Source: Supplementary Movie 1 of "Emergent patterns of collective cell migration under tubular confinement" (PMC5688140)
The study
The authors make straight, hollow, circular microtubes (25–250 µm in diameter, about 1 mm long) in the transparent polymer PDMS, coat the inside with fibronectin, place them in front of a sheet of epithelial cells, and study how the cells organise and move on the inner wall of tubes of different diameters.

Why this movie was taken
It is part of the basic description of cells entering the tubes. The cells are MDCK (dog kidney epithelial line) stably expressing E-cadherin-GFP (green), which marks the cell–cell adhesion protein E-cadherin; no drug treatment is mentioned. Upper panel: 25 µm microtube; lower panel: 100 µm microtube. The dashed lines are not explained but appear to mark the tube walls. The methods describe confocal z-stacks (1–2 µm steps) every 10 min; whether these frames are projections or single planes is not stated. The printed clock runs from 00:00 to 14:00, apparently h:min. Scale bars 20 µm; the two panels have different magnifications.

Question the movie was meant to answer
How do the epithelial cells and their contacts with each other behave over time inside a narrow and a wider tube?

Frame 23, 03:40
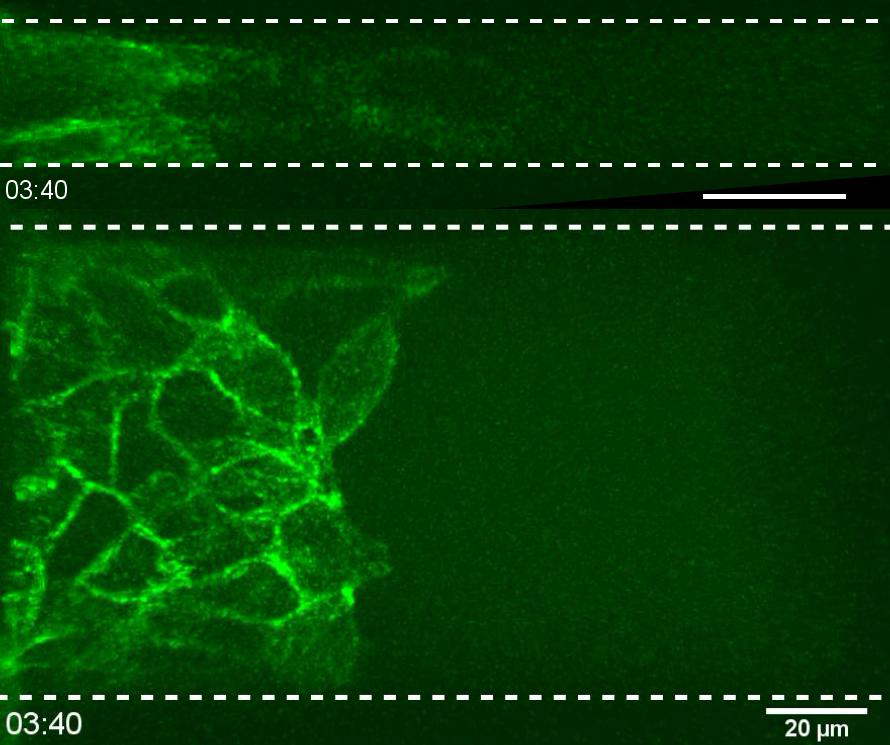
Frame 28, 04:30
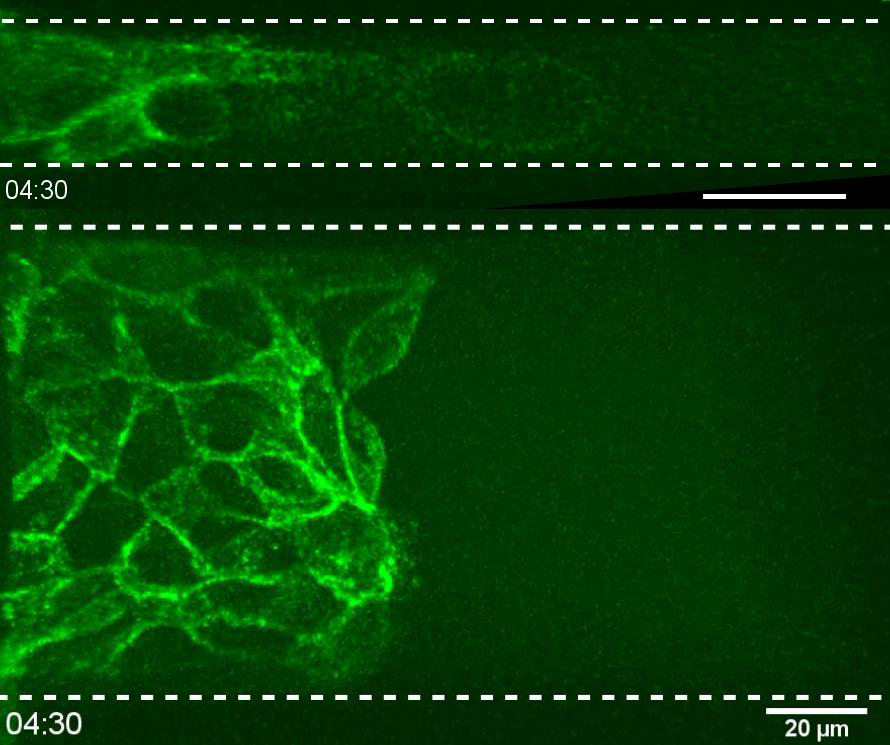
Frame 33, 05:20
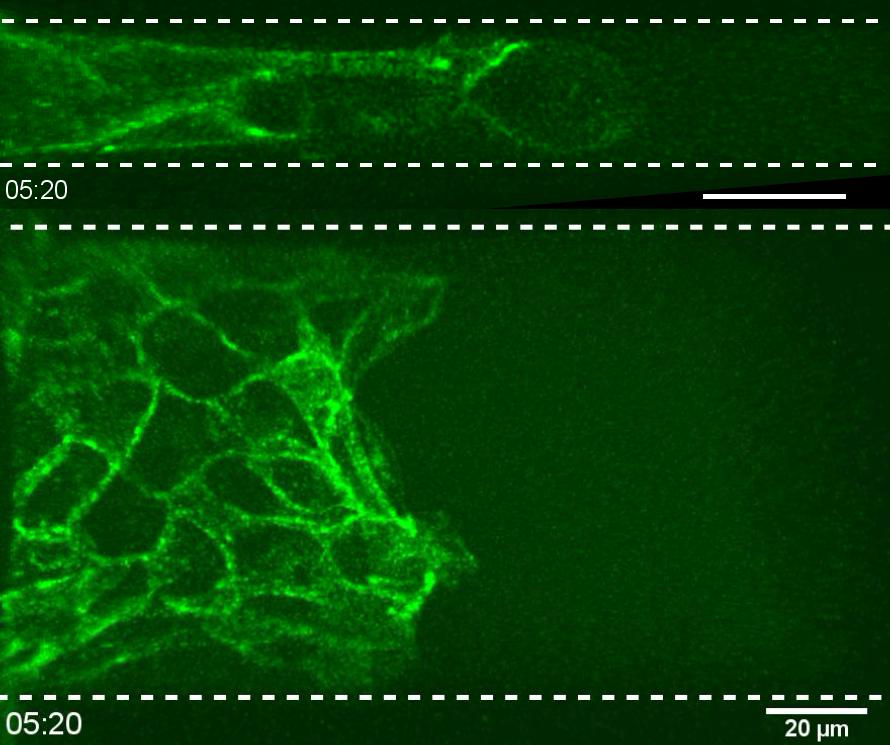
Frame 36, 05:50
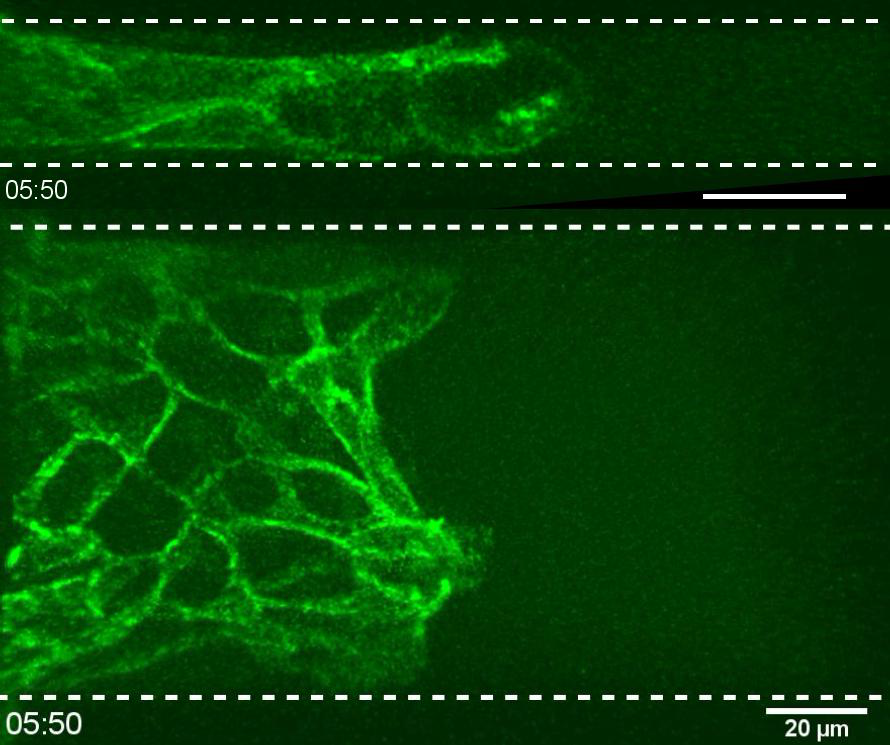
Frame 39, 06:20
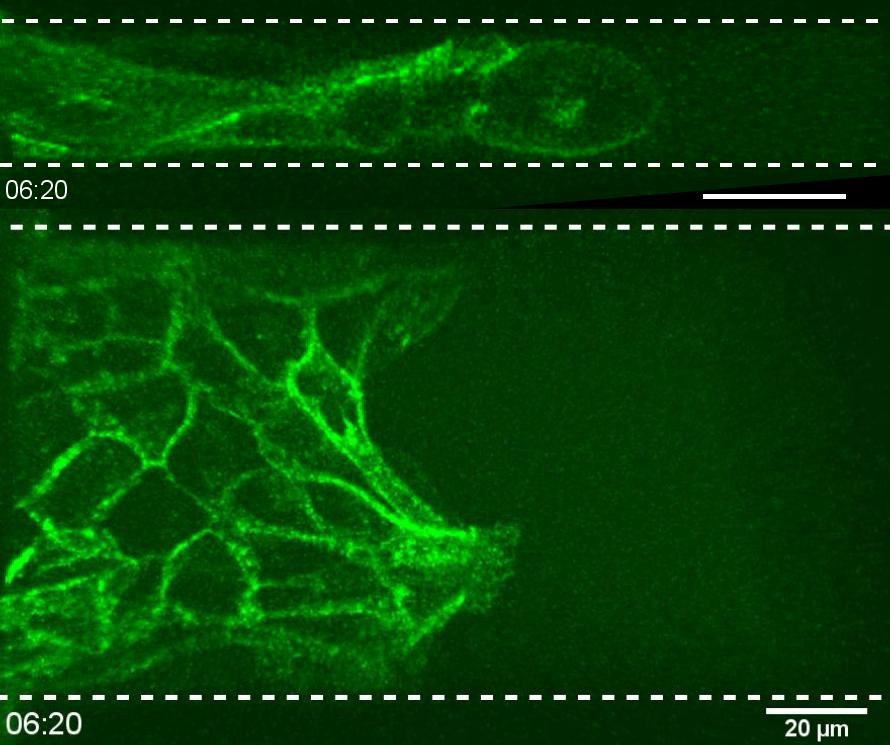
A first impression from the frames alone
A leader that seems to break away is caught by a follower's thin process, a new E-cadherin contact grows, and the pair then recoils. The frames show a dim gap behind the leader by 03:20 and a follower process along the wall by 04:20. A small E-cadherin spot appears at 04:50, a contact about 10 µm long by 05:20, and the leader moves back about 6 µm by 05:50. Cadherins that meet across membranes cluster and couple to actomyosin, so the order spot, long contact, recoil fits a new junction that becomes load-bearing. I infer that a single-file train with only one front contact can break and repair itself through follower protrusions. A thin link elsewhere on the wall may have survived out of view.

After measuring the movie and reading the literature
Bright contact grows behind a straying leader cell
In one narrow tube, a leading kidney cell pulled ahead until the space behind it was almost dark, then a bright cadherin contact grew at its rear and the cell slipped back about 6 µm; whether it had truly broken away, and whether the contact pulled it, cannot be told from this movie.

Two tests that the first reader's story needs cannot be run on this movie: a membrane marker or full volume to show that the leader broke away, and cutting or force measurement to show that the new contact pulled it back. What remains is one event in one tube (1 of 1).

The visible sequence is mostly there. From 03:00 the leader moves ahead and the signal behind it falls from 34.7 grey levels to 6.2 at 03:40. That is above empty tube, and I first took it as a surviving link. A stricter control, built from a sheet edge facing open lumen and a mirrored leader front, gives similar values for cells that truly are apart. So 03:40, 04:00 and 04:10 fit separation, and 03:50 is borderline. By 04:20-04:40 a wider space holds 12.4-15.0, more than nearly all synthetic pairs with a narrower gap, and a dim body is visible there. The leader was therefore probably touching dim cell material before the bright contact appeared. Whether it had been apart earlier cannot be told.

A bright process extends along the wall, and bright area at the leader's rear grows from about 1 to 72 µm² between 04:40 and 05:20, with steady background and follower brightness. An earlier spot near the same place weakens the idea that contact began at 04:50.

The front then slips back 5.9 µm and the next cell advances about 7 µm. The slip is undone by 06:10 while the contact is still bright. Of three retraction episodes of about 5-8 µm in 14 h, two have no visible gap or new process. Contact area does not significantly predict front motion (rho -0.31, p 0.15), nor does the bright front spot seen in two slips (rho -0.12, p 0.33). Ordinary contraction-relaxation, which the paper reports, is enough to explain the slip but is not proved to be its cause.

I viewed all nine main figures. They report backward motion in 25 µm tubes, and leader detachment after mitomycin C in 15 of 17, but no recapture. No other movie opened shows E-cadherin. E-cadherin tethers restricting departure are known in 4T1 cells; cadherin junctions that form and then pull are known in endothelium.

What is new is small: one untreated sequence of an E-cadherin contact building at a straying leader's rear. Break, repair and recoil remain a hypothesis.

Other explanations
R1 (about 25%): true separation for up to about 40 min (03:40-04:10), then recapture. For: 3 of 4 gap frames fit separated edges. Against: 03:50 borderline; dim material fills the space by 04:20, before the bright contact; a link out of plane is possible.

R2 (about 35% as a cause of the slip; overlaps R1 and the main reading): the contact bears load and pulls the leader back. For: slip starts about 30 min after the contact brightens; both cells converge. Against: contact area versus front velocity is weak and not significant (rho -0.31, p 0.15; lags of 1-3 frames p 0.26-0.77); front recovers with the contact still bright; 2 of 3 retractions lack a new contact. The small sample cannot exclude it.

R3 (about 15%): focus or projection; leader dims and brightens under steady background, and frame type is not stated.

R4 (about 10%): leader rounds on its own, e.g. for division. Round at 05:40-06:50, but no clear halving afterwards.

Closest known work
Nearest opened: PMC5688140 (source): same cells and tube, contraction-relaxation, leader detachment after mitomycin C. Left as new: one untreated sequence of E-cadherin building at a straying leader's rear.
PMC5862898 (opened, passages): 4T1 cells held in loose clusters by thin tethers attached through E-cadherin-rich adhesions, restricting departure; differs in cell type and absence of a tube.
PMC6119192 (opened, passages): endothelial protrusions make a new distal cadherin junction while keeping the old one, then pull; differs in VE-cadherin, about 6 min cycles, vessels.
PMC12410839 (opened, passages): strand ruptures in microchannels; simulations do not consider reattachment.
PMC13117676 (opened, passages): single-cell trains; no junction imaging in passages read.
PMC5738342 (abstract only): intermittent lamellipodia form new VE-cadherin adhesions.

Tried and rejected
Automatic gap finder failed: its front detector caught noise. My first haze control seemed to favour a persistent link; the two-sided synthetic control did not support that for 03:40, 04:00 and 04:10, so the claim was withdrawn. Its limits: the mirrored edge is the leader's front, not rear, and bands are narrower than the tube. Front spot as a marker of retraction: not supported overall (rho -0.12, p 0.33). Contact area as a predictor of front motion: not significant. Leader division: not supported. Movies 4, 7, 8 cannot test the contact.

